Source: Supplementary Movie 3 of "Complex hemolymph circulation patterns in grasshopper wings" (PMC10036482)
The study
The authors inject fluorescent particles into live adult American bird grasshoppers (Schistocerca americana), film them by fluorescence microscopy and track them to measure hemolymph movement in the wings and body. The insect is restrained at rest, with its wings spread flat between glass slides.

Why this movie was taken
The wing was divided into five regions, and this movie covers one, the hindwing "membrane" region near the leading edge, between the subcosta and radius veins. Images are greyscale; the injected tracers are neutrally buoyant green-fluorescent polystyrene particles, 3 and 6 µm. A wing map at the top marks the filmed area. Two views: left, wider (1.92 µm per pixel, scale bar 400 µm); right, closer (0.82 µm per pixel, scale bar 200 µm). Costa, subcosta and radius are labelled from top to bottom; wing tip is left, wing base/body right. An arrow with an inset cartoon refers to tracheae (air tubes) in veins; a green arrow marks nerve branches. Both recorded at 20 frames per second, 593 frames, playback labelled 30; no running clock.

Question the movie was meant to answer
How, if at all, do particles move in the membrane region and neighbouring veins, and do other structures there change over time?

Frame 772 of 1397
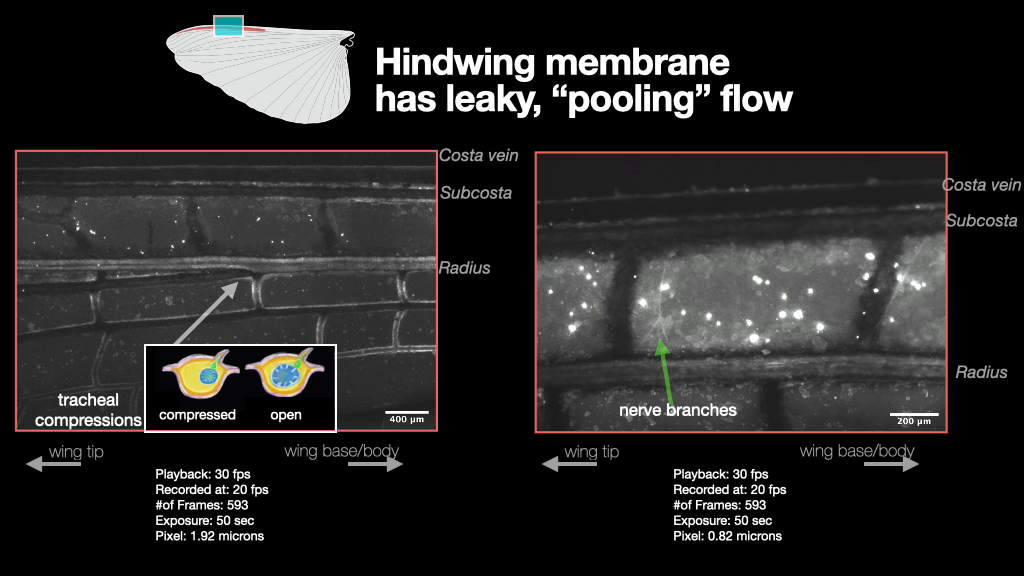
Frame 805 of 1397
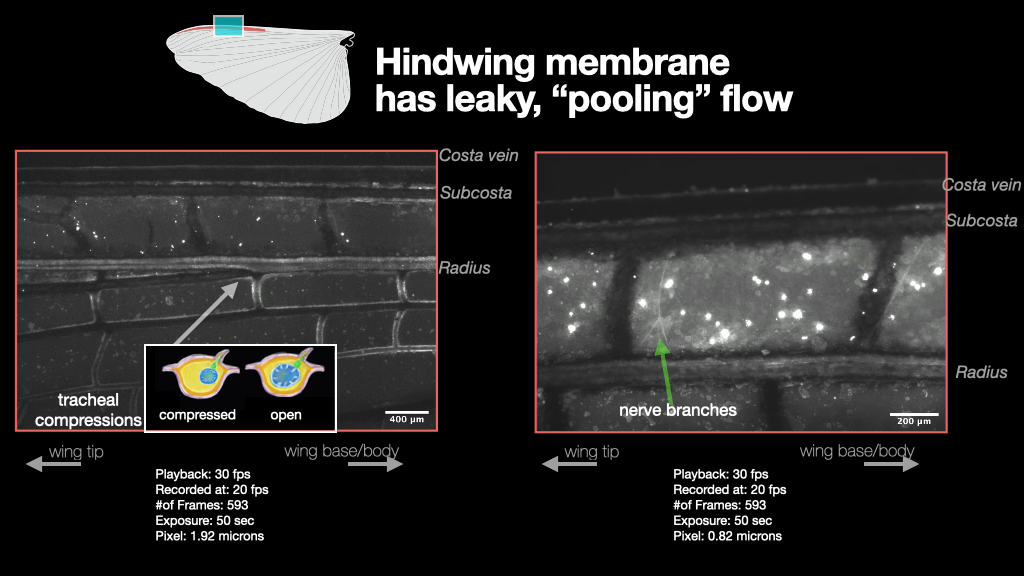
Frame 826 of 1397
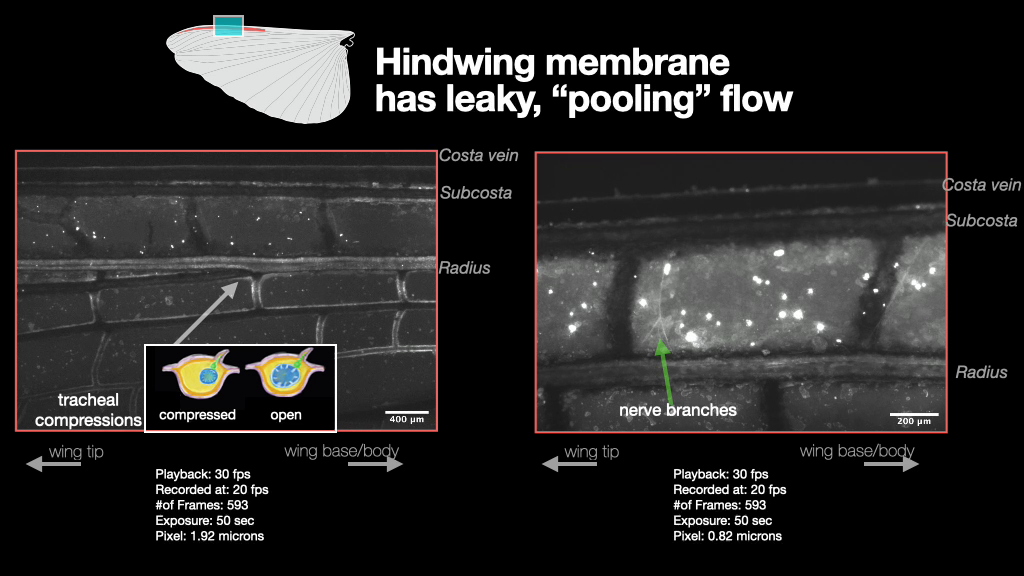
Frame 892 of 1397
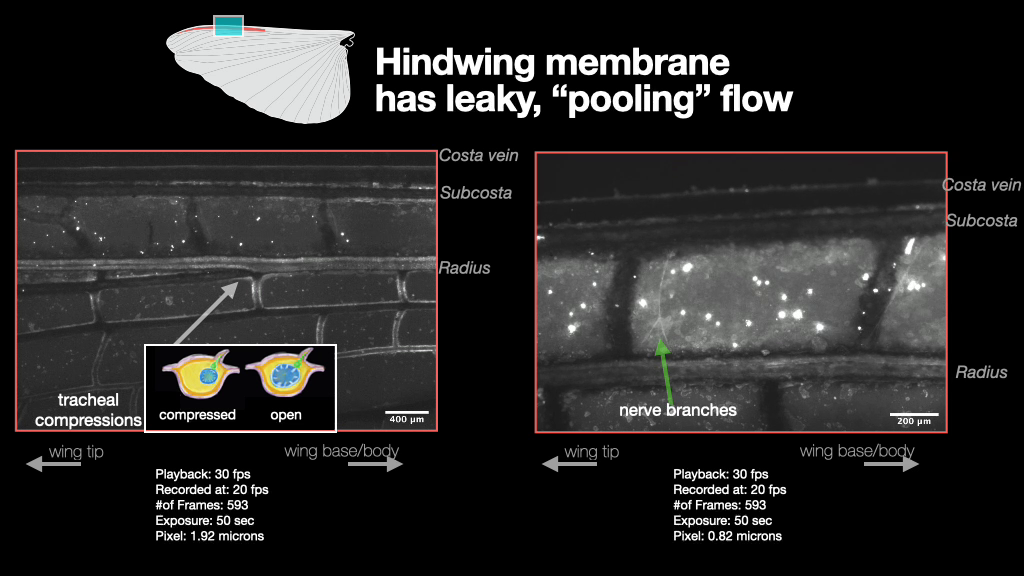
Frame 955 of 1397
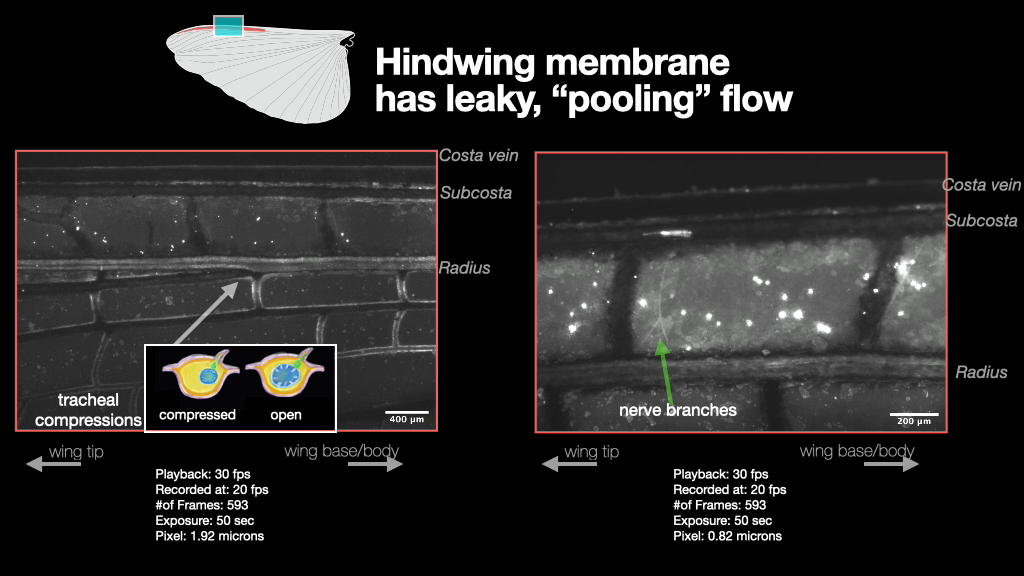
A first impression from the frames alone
Each tracheal compression coincides with a tipward hemolymph surge. Seen: seven brief compressions in the one full pass (near frames 694, 766, 829, 910, 1006, 1093 and 1171). Each comes with a tipward kick of tracers in the sinus or radius, followed by a baseward run as the tracheae reopen. The labels announce the compressions but not their tight coupling to tracer reversal. Inference: air and hemolymph exchange volume inside a stiff vein, so the surge may squeeze the trachea, or the shrinking trachea may draw hemolymph in. The movie cannot separate these.

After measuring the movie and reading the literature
Wing air tubes narrow when blood surges outward
In one grasshopper hindwing recording, the air tubes by the radius vein appeared to narrow seven times, each time as blood particles jerked toward the wing tip and then ran back toward the body; the paper already describes this pairing in words.

Two needed tests cannot be run on this movie: the body and its pressure are not filmed, and the decoded frames are 150 ms apart, so neither the cause nor the order of events can be settled. No other movie opened lets the tracheal change be repeated.

What is seen, in one recording of one animal: the wide view is frozen until about frame 655 and then plays a single 29.7 s pass. In it, the tracheae at the labelled branch and in the base-side radius change seven times, for 0.60-0.75 s each, about every 4 s, in the manner of narrowing. In 7 of 7 events tracers in the neighbouring sinus move net tipward, and in 7 of 7 they then move net baseward. The pairing is weaker in two events (8 tipward against 5 baseward moves), the background flow is baseward anyway, and one tipward run at 976-979 has no compression. Moving the event times around the record does not reproduce the effect, apart from a shift that I take to be the real alignment wrapped round.

The whole wing also slides tipward by about a third of a displayed pixel in 7 of 7 events. With that motion removed, the radius and branch changes remain and repeat between alternate events (r about 0.9), well above a control vein. They are not perfectly isolated: the subcosta strip also changes repeatably (r 0.81).

Which comes first is open. Tracers lead in 5 of 7 events at the 20% rise, the trachea leads in 5 of 7 at the 50% rise, and the cross-correlation slightly favours the trachea. The first reader's caution that squeezing and suction cannot be separated therefore stands. The paper's wording, compressing "under pulses of hemolymph", claims an order that these frames do not show. A ventilatory pressure pulse from the body, squeezing soft tracheae, is the best inference (about 0.55); air withdrawal with hemolymph filling the space is the main rival (about 0.30). Exchange of volume within this vein is untested, since the tracked tracers lie in the sinus.

The close view, a separate recording, shows wing jerks and stepwise tipward advance, but no baseward return and no tracheal signal above control tissue. It does not support generality.

The pairing is already in the source paper, which states for this movie that tracheae compress with hemolymph pulses and expand on reversal. Figures 1, 3 and 4 do not plot it; Figures 2 and 5 were not opened. The nearest outside result is the same sign of exchange in a butterfly. Only the per-event numbers and the locked wing shift are added, so the score is low.

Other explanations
1. Air leaves the trachea first and hemolymph fills the space, as described for butterflies (PMC6987309). For: near-zero lag, with slight trachea-first leanings at the 50% onset and in the cross-correlation. Against: tracers start first in 5 of 7 at the 20% onset; the whole-wing shift is not required. Not excluded, about 0.30.
2. Both follow one ventilatory stroke with no volume exchange between this trachea and these tracers. For: the wing shift shares the timing, and the tracked tracers lie in the sinus, not in the vein holding the trachea. Not excluded, about 0.13.
3. Wing motion or focus change imitating compression. The shift is real but was removed, and the radius and branch changes are larger and more repeatable than in the control vein. Against full rejection: the subcosta strip also changes repeatably (rms 2.17, r 0.81), so some residual motion or moving tracers remain; an out-of-plane tilt was not tested. About 0.02 as the whole explanation, since tracer kicks of many pixels survive.
4. Codec keyframes: rejected; these recur every 10 kept frames, events every 21-32.

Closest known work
PMC10036482 (source, opened): same movie, same coupling and reversal in words. Left as new: only the per-event count, duration, bound on lag, and the locked whole-wing shift in one recording.
PMC6987309 (Tsai 2020, opened; nearest outside paper): in Vanessa cardui, when the trachea narrows hemolymph flows toward the tip, and when it expands hemolymph is drawn to the base, in a rigid vein. Same sign and argument; differs in insect order and in the tidal regime.
PMC8444497 (Schachat 2021, opened): summarises tidal air/hemolymph exchange in Lepidoptera, many cycles per hour, citing Wasserthal on Attacus; the Wasserthal papers were not opened.
PMC6465363 (opened): beetle hemolymph pressure pulses with abdominal movements; no wings.

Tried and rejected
Tracers lead the trachea: hinted by the event average, not supported by per-event onsets or cross-correlation. Repeat of the tracheal change in the close view: no better than control tissue. Repeat in Movies 1, 2, 4, 6, 7: not resolvable. Automatic scale-bar reading failed, so micrometre values are rough. Direct measurement of tube width failed for lack of pixels. My first version said the cross-correlation put the lag at zero and that the change was absent from control tissue; both were too strong and are corrected here.

